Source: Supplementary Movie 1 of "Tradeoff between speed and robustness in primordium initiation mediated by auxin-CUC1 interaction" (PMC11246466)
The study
The authors ask how Arabidopsis flowers reproducibly start four sepals, the outermost floral organs. They compare wild type (WT) with the drmy1 mutant, already known from earlier work to form sepals that vary in number, size and position, and study auxin and CUC1, a transcription factor involved in specifying organ boundaries.

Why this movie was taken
To follow where the CUC1 gene is expressed in young, developing flower buds, live imaged by confocal microscopy on dissected inflorescences in culture. Left column WT, right column drmy1. Top row: the transcriptional reporter pCUC1::3xVENUS-N7 (yellow, heterozygous), which reports CUC1 expression, not CUC1 protein. Bottom row: VENUS merged with chlorophyll (magenta), which shows bud shape. Time points are 6 h apart; no clock is printed and total duration is not stated for the movie. The file has more frames than time points, so frames may be repeated or blended. Scale bar 25 µm.

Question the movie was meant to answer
Where in the bud is the CUC1 reporter expressed over time, and how do WT and drmy1 compare?

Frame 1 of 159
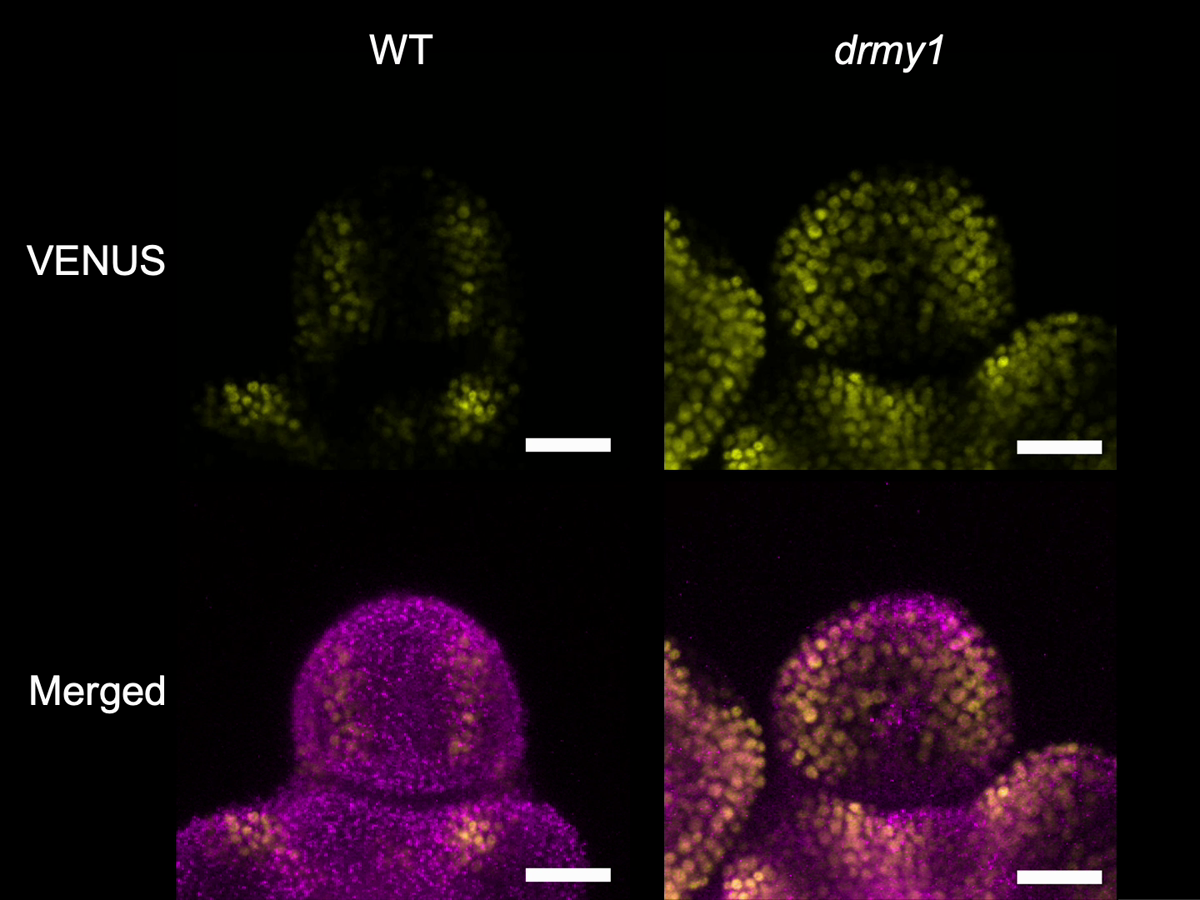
These are young Arabidopsis floral meristems: domes of dividing stem-cell-derived tissue, each budding from the inflorescence meristem below it. A bud normally starts four sepals around its rim: one outer (away from the inflorescence meristem), one inner (facing it) and two lateral. In other work, auxin maxima mark where organs start, while CUC transcription factors restrain growth in the boundaries between them. Sepal number and position therefore depend on both patterns being drawn in the right places. The N7 tag holds VENUS in nuclei, so each bright dot is a cell that has been transcribing from the CUC1 promoter; a stable reporter may lag behind shut-off.

Both buds are still smooth domes with no visible sepal bulges, so CUC1 is already patterned before outgrowth. In WT, CUC1-reporting cells form two stripes running between the inner and outer sides, leaving the centre and much of the periphery weak. In drmy1, expressing cells spread over most of the dome, including the outer periphery, and are sparser only in the centre and toward the inflorescence meristem. The drmy1 inflorescence tissue is also broadly positive, whereas WT has mainly two discrete patches there. The movie will test whether each pattern resolves into four boundaries. Loss of DRMY1 probably relaxes spatial restriction of CUC1, though one bud per genotype cannot establish that.

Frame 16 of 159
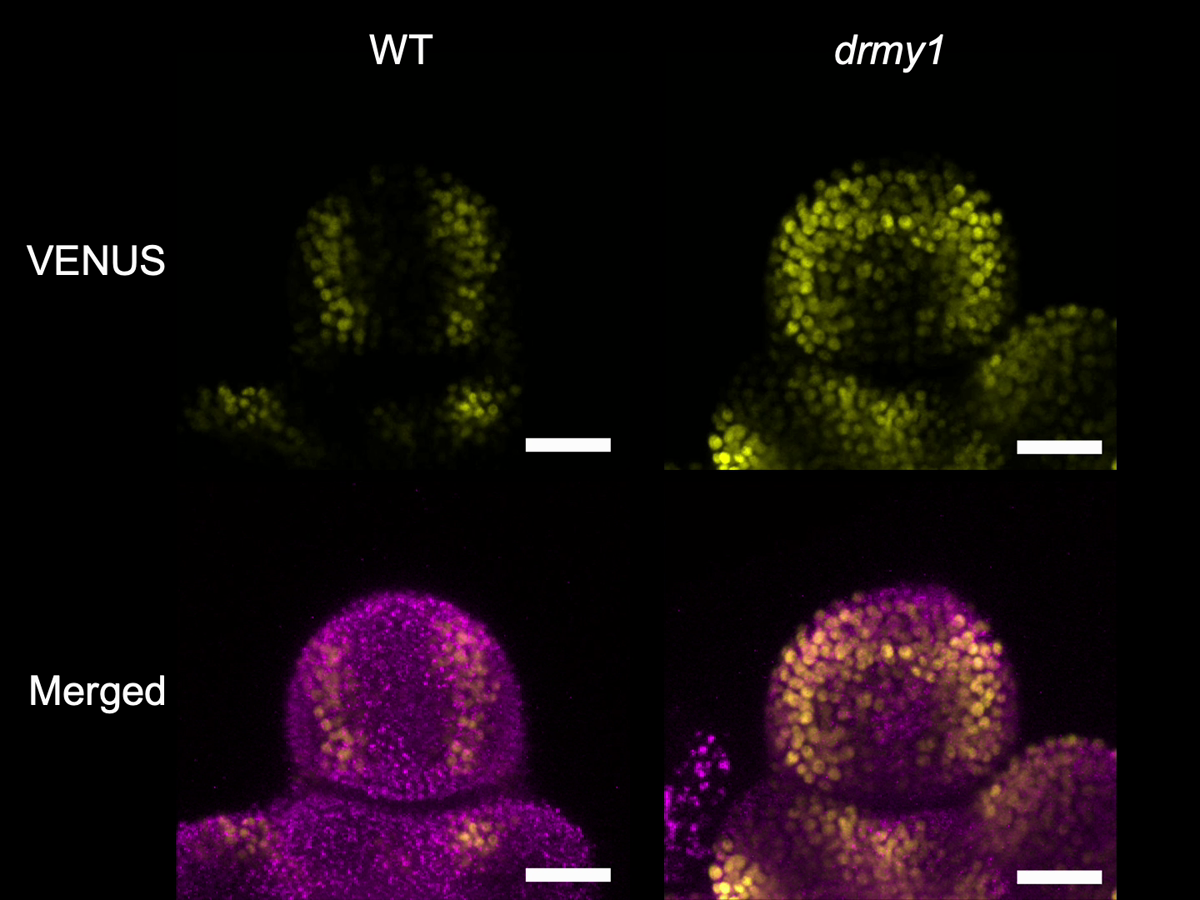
Both buds are sharpening their CUC1 pattern before any sepal bulges, but toward different layouts. In WT, the two stripes gain reporter and stand out more clearly as bands running between the inner and outer sides. The centre stays almost silent and the outer rim weak, so the rise is local rather than a general brightening. Each stripe is still continuous, so four separate boundaries have not yet resolved.

In drmy1, the diffuse pattern consolidates into a broad horseshoe: cells along both flanks and across the outer side gain VENUS, including a row between the outer periphery and the centre, while the centre and inner side stay weaker. The mutant therefore still patterns CUC1, but does not exclude it from the outer region where a sepal would normally start. In other work, auxin and CUC activity shape each other; auxin that is poorly focused there might leave CUC1 unrestricted, though auxin is not imaged here. VENUS accumulation may also exaggerate recent increases.

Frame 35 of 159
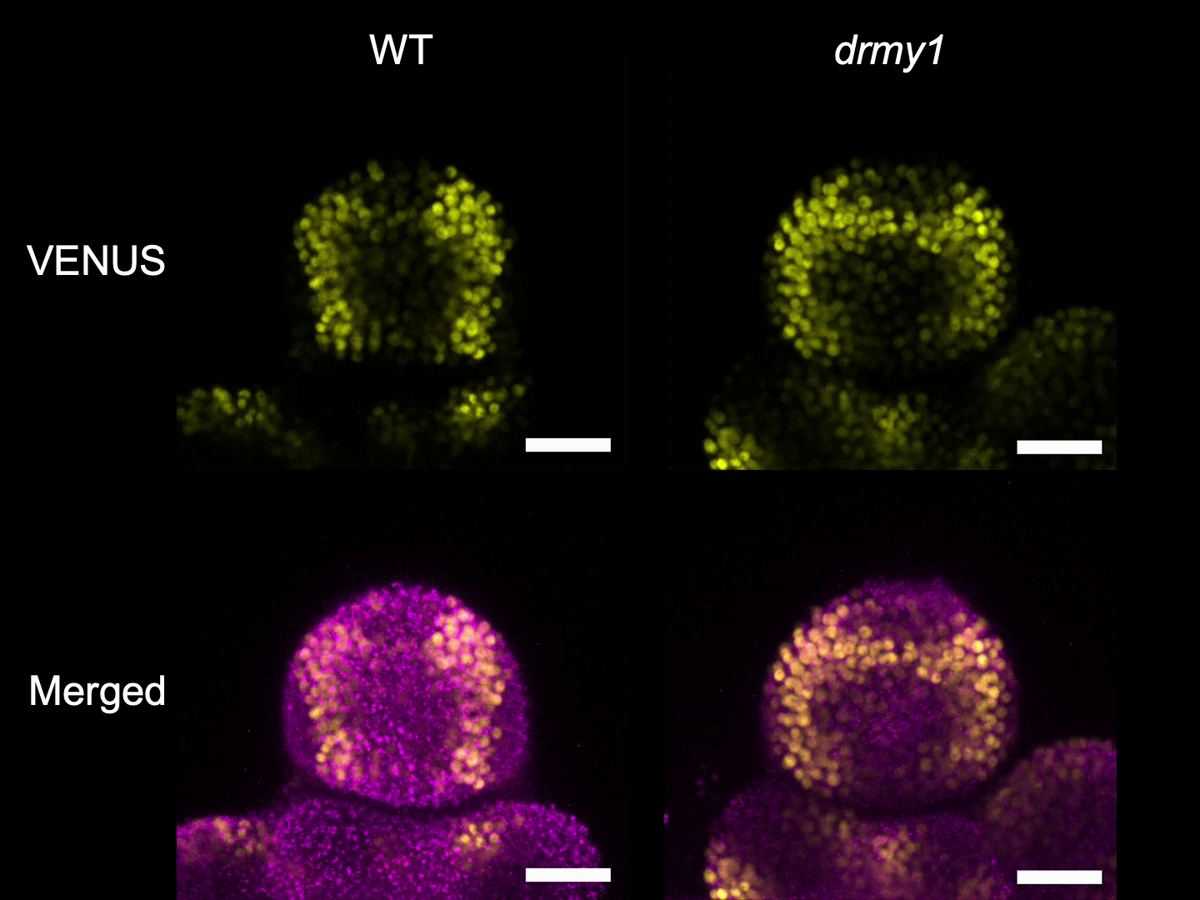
WT cells are raising CUC1 promoter activity most strongly toward the ends of the two stripes, the diagonal positions where boundaries between four sepals would lie. The outer ends broaden and the inner ends form brighter clusters, while fainter VENUS-positive nuclei begin to bridge the stripes on the inner and outer sides of the centre. The flanks also roughly double their reporter and the bands are still continuous there, so this is probably a first step from two stripes toward a ring with four peaks.

In drmy1, the outermost cells lose reporter while the row just inside them keeps it, leaving a narrower arc between that periphery and the centre. The mutant is now starting to clear CUC1 expression from part of the outer region, which in WT was weak from the start. Such clearing could reflect auxin building up at a future outer sepal, with the arc marking its boundary with the meristem centre. The mutant flanks remain broadly positive out to the lateral edges, without distinct diagonal peaks.

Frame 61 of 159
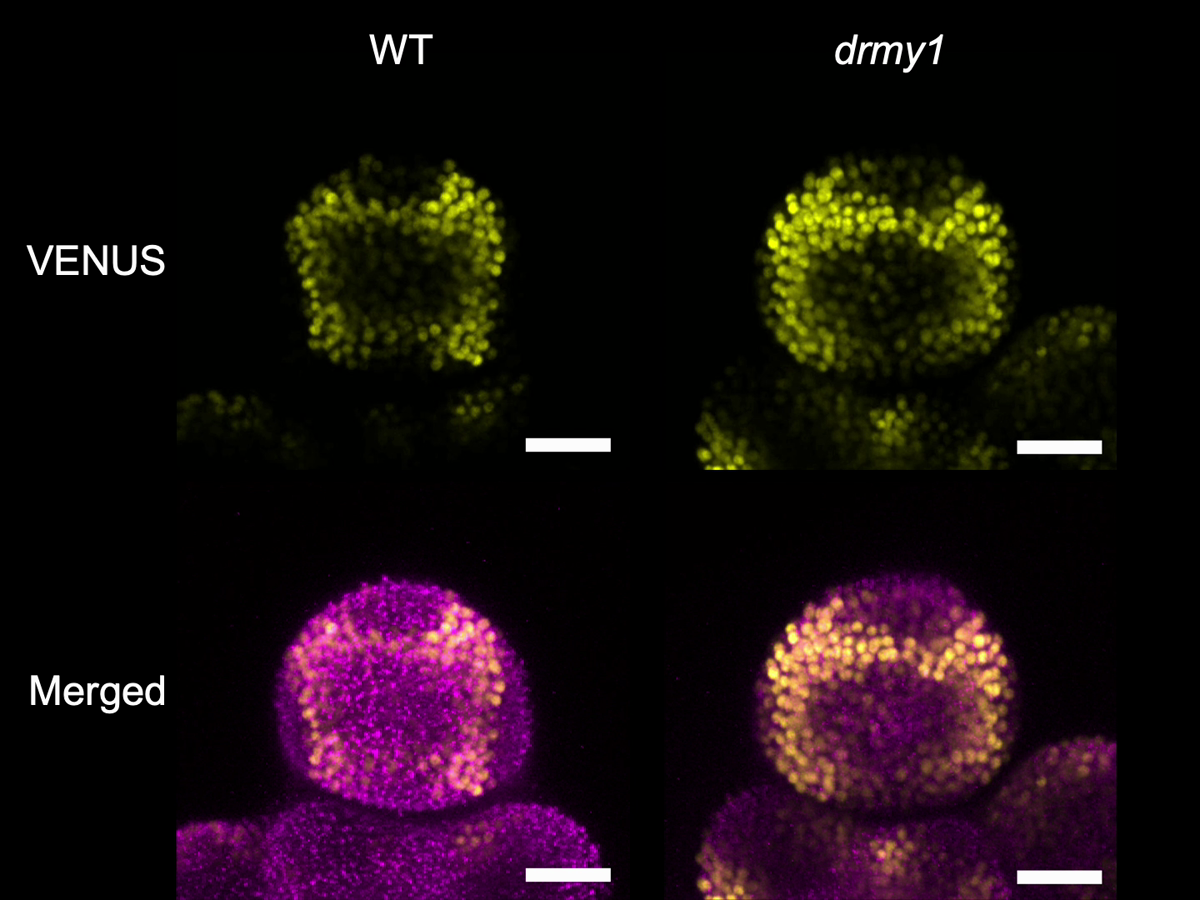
The WT bud is joining its two CUC1 stripes into a four-cornered ring. Cells on the outer and inner sides of the centre gain reporter and bridge the stripes, while each stripe fades and thins midway along its flank, so VENUS is strongest at the four diagonals. The ring encloses a quiet centre and leaves four weak peripheral regions, where sepals would be expected. It probably marks the boundaries between sepals at its corners and between sepals and meristem along its sides, before any clear bulging.

The drmy1 bud intensifies a thick arc along its flanks and outer side and only begins to extend it across the inner side, where nuclei are still faint. Its outer periphery remains weak, yet VENUS-positive cells reach the lateral edges, and no four comparable peaks separate. WT now forming an outer bridge suggests that the mutant arc is not itself abnormal; the clearer difference is poor lateral restriction. Less focused auxin could explain this. The two buds are almost equally wide, about 77 µm, so a large lag in growth probably does not, although width is only a rough guide to stage.

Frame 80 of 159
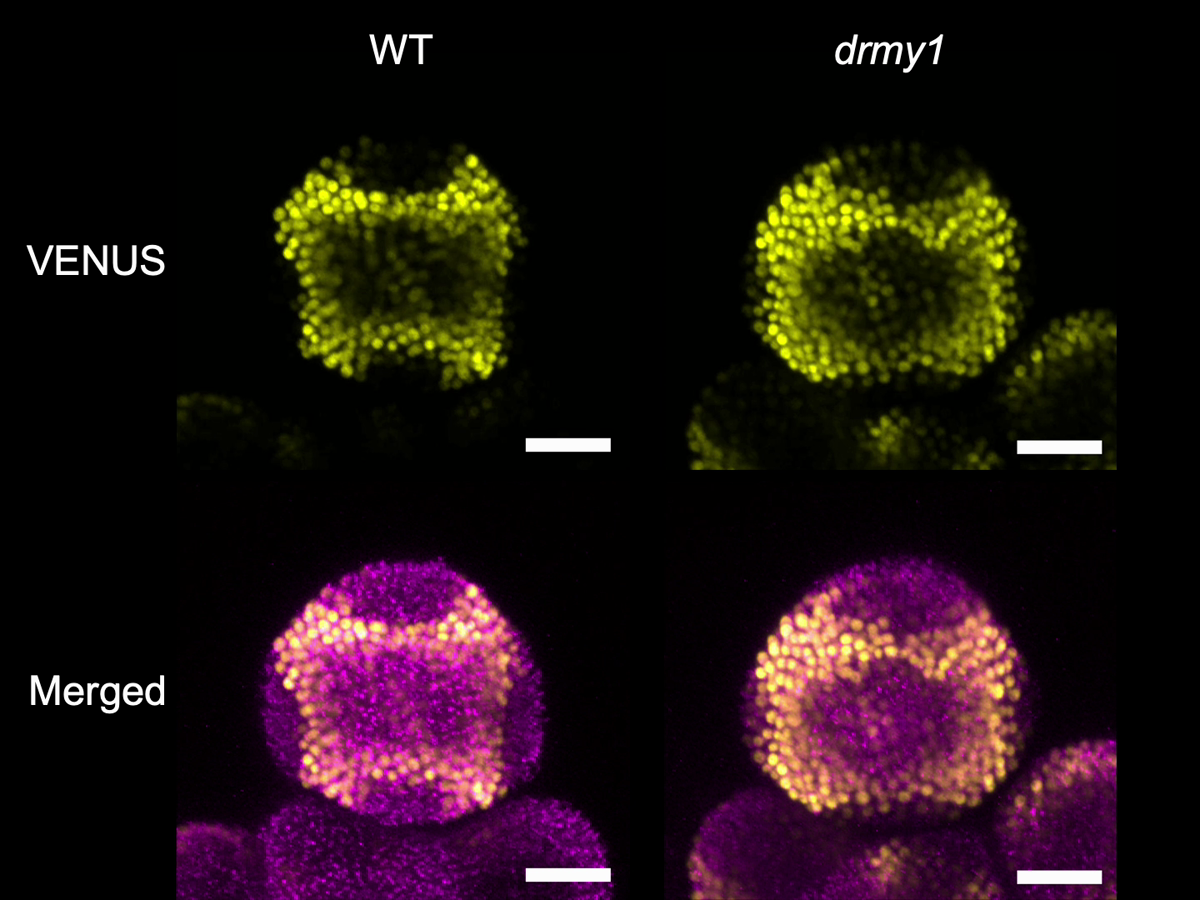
The WT bud is consolidating its four-sided CUC1 ring while the reporter-poor tissue outside it expands. The outer and inner bridges fill in strongly with VENUS-positive nuclei, the corners stay broad, and the flanks remain narrow. The weak zone on the inner side opens most, from about 8 to 14 µm deep; the outer zone, already the deepest, grows a little, and the lateral ones scarcely deepen. These are probably the four sepal-forming regions growing as CUC1 activity marks their edges, though none has yet become a distinct sepal.

The drmy1 bud also grows and completes its ring, with the inner side catching up in reporter. Its outer band thins in the middle beside a clearer outer periphery, giving one WT-like gap. The flanks and inner side stay thickly positive almost to the bud edge, leaving only slivers of weak tissue. Both buds are now about 85 µm wide, and WT kept its lateral periphery weak even before its ring closed, so the mutant is not simply a smaller WT bud running behind. It seems able to raise CUC1 expression but slow or poor at excluding it, perhaps because auxin is less focused there.

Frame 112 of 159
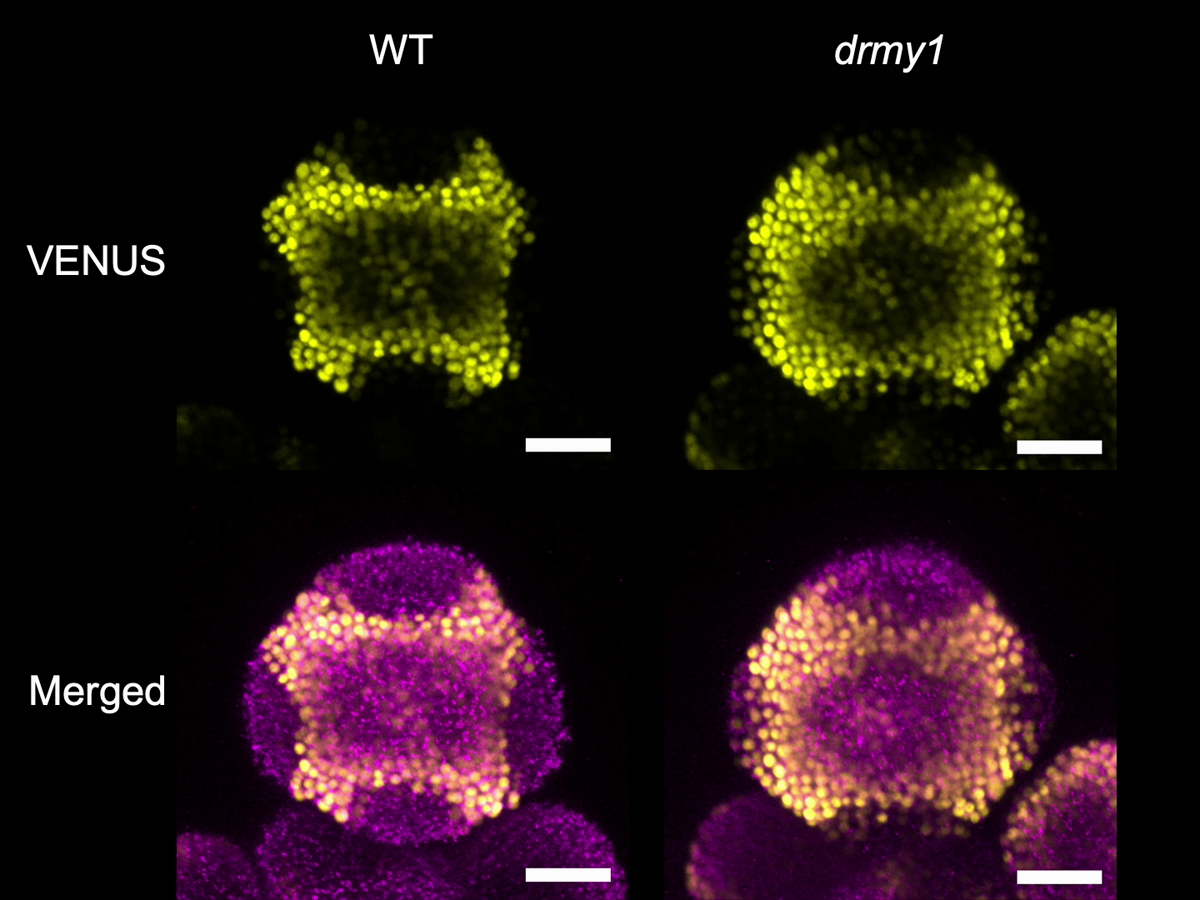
The WT bud is starting to push out sepals from the four regions that its CUC1 pattern left free. Reporter-poor tissue expands beyond the ring on the outer, inner and both lateral sides, and the rim becomes gently lobed. VENUS-positive cells stay in narrow bands beside the meristem centre and spread outward at the four diagonals, as expected if CUC1 marks the boundaries while auxin-rich tissue between them grows, though auxin remains unseen.

The drmy1 bud enlarges at a similar rate, and its outer side bulges clear of reporter. The outer bridge behind that bulge loses about two fifths of its reporter, while the inner band still brightens and gathers a bright cluster at each of its corners, so the two sides of the ring are out of step. The flanks stay broad, but nuclei near the lateral edges become sparser and unequal in brightness, with weakly expressing tissue emerging more beyond one flank than the other. The mutant is therefore beginning to exclude CUC1 expression laterally, well after WT and unevenly. Growth diluting stable VENUS could contribute to the fading, but would not by itself dim one side while another brightens.

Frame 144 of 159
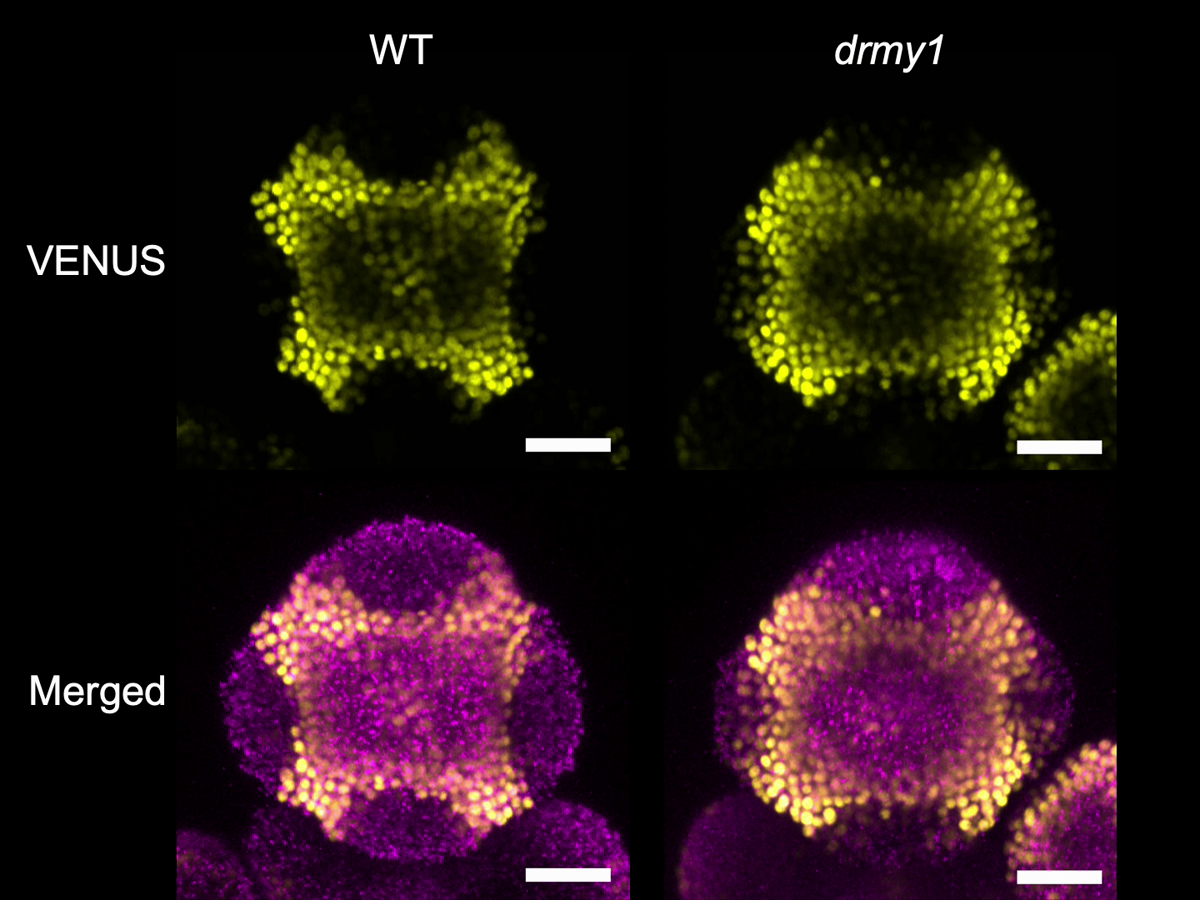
The WT bud is turning its four-part CUC1 pattern into shape: reporter-poor sepal primordia bulge out on all four sides, the outer one deepest at about 28 µm against about 20 µm for the others, while VENUS-positive cells stay behind at the corners and in thin bands around the centre. The outer band fades most along its middle as the corners spread outward; the inner band holds its level. Beside one lateral sepal, nuclei line up in a narrow curved row and look elongated, as expected if boundary cells are being squeezed into a crease, though a tilted surface seen in projection could look similar. In other work, cell division falls and CUC genes act in such boundaries (PMC5608315), which would help growing sepals separate.

The drmy1 bud now moves toward the same layout. Its outer primordium stands clear of reporter, weak tissue extends beyond both flanks, further on one side, and mid-flank expression thins, leaving four broad, unequal corner zones that are brightest on the inner side. A shallow rim of weak tissue also emerges on the inner side, about half as deep as in WT, and scattered VENUS-positive cells persist there and laterally. The mutant therefore delays and blurs CUC1 exclusion rather than abolishing it. In other work, drmy1 sepals start late and at variable times (PMC13508305), and uneven clearing like this could plausibly contribute.

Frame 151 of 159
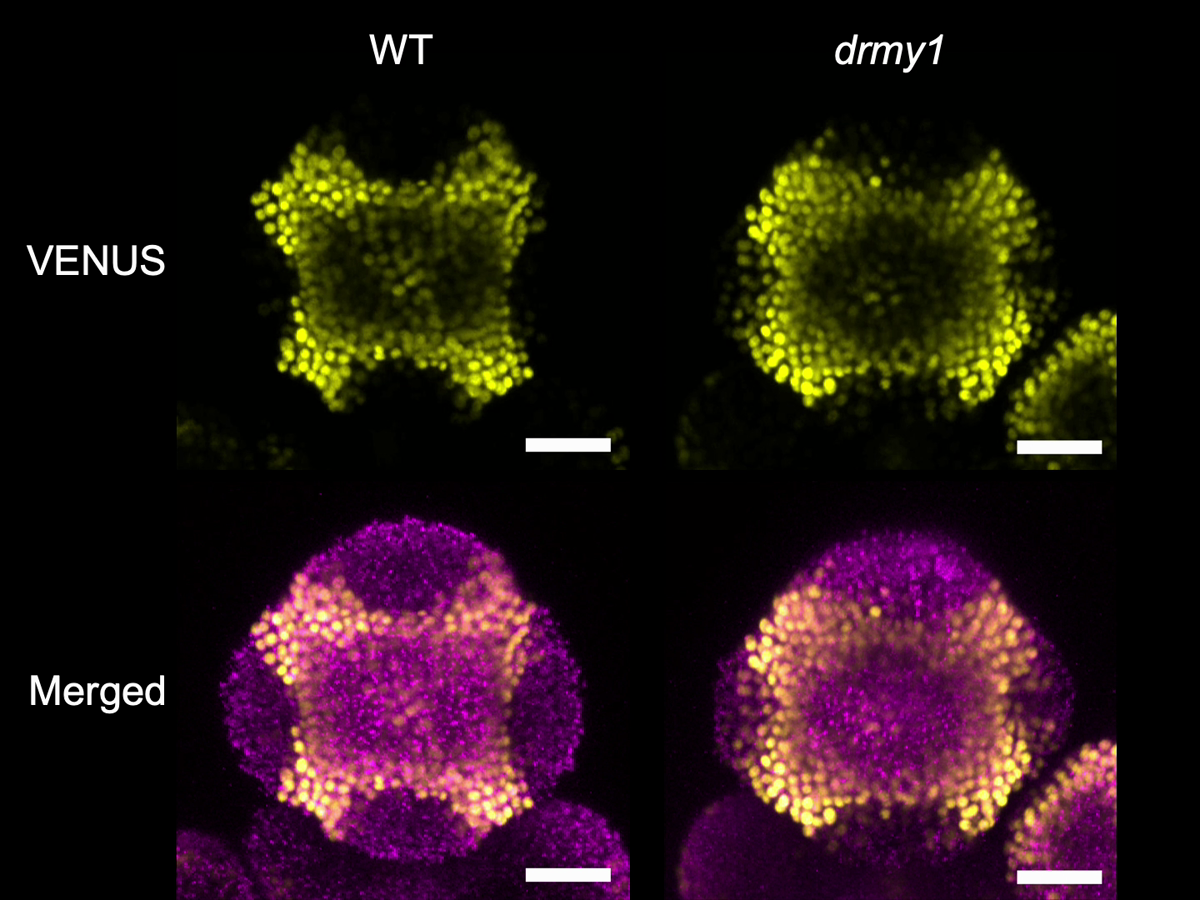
Neither bud changes over this interval: every nucleus holds its position and brightness because this is the same 6 h time point shown again, so it is not evidence that patterning has stopped. WT therefore still has four reporter-poor sepal primordia separated by compact CUC1 corners, while drmy1 has a clear outer primordium but lateral and inner regions still dotted with VENUS-positive cells.

The meristem centre is low in CUC1 activity but not silent, since both buds have faintly positive nuclei in the middle, most clearly in WT. The WT centre was almost dark at the start and has gained reporter steadily as the bud grew, so these cells are probably transcribing CUC1 anew rather than keeping old VENUS, although light from deeper cells may add to it. The drmy1 centre was already positive at the start and has dimmed since the ring closed, so leftover VENUS could explain its nuclei.

Beside the mutant bud, a neighbouring bud, only partly in view, carries reporter right to its visible edge. This resembles the broad peripheral expression the main drmy1 bud showed early on, which hints that the poor exclusion is not unique to one bud, although the neighbour's stage is uncertain.

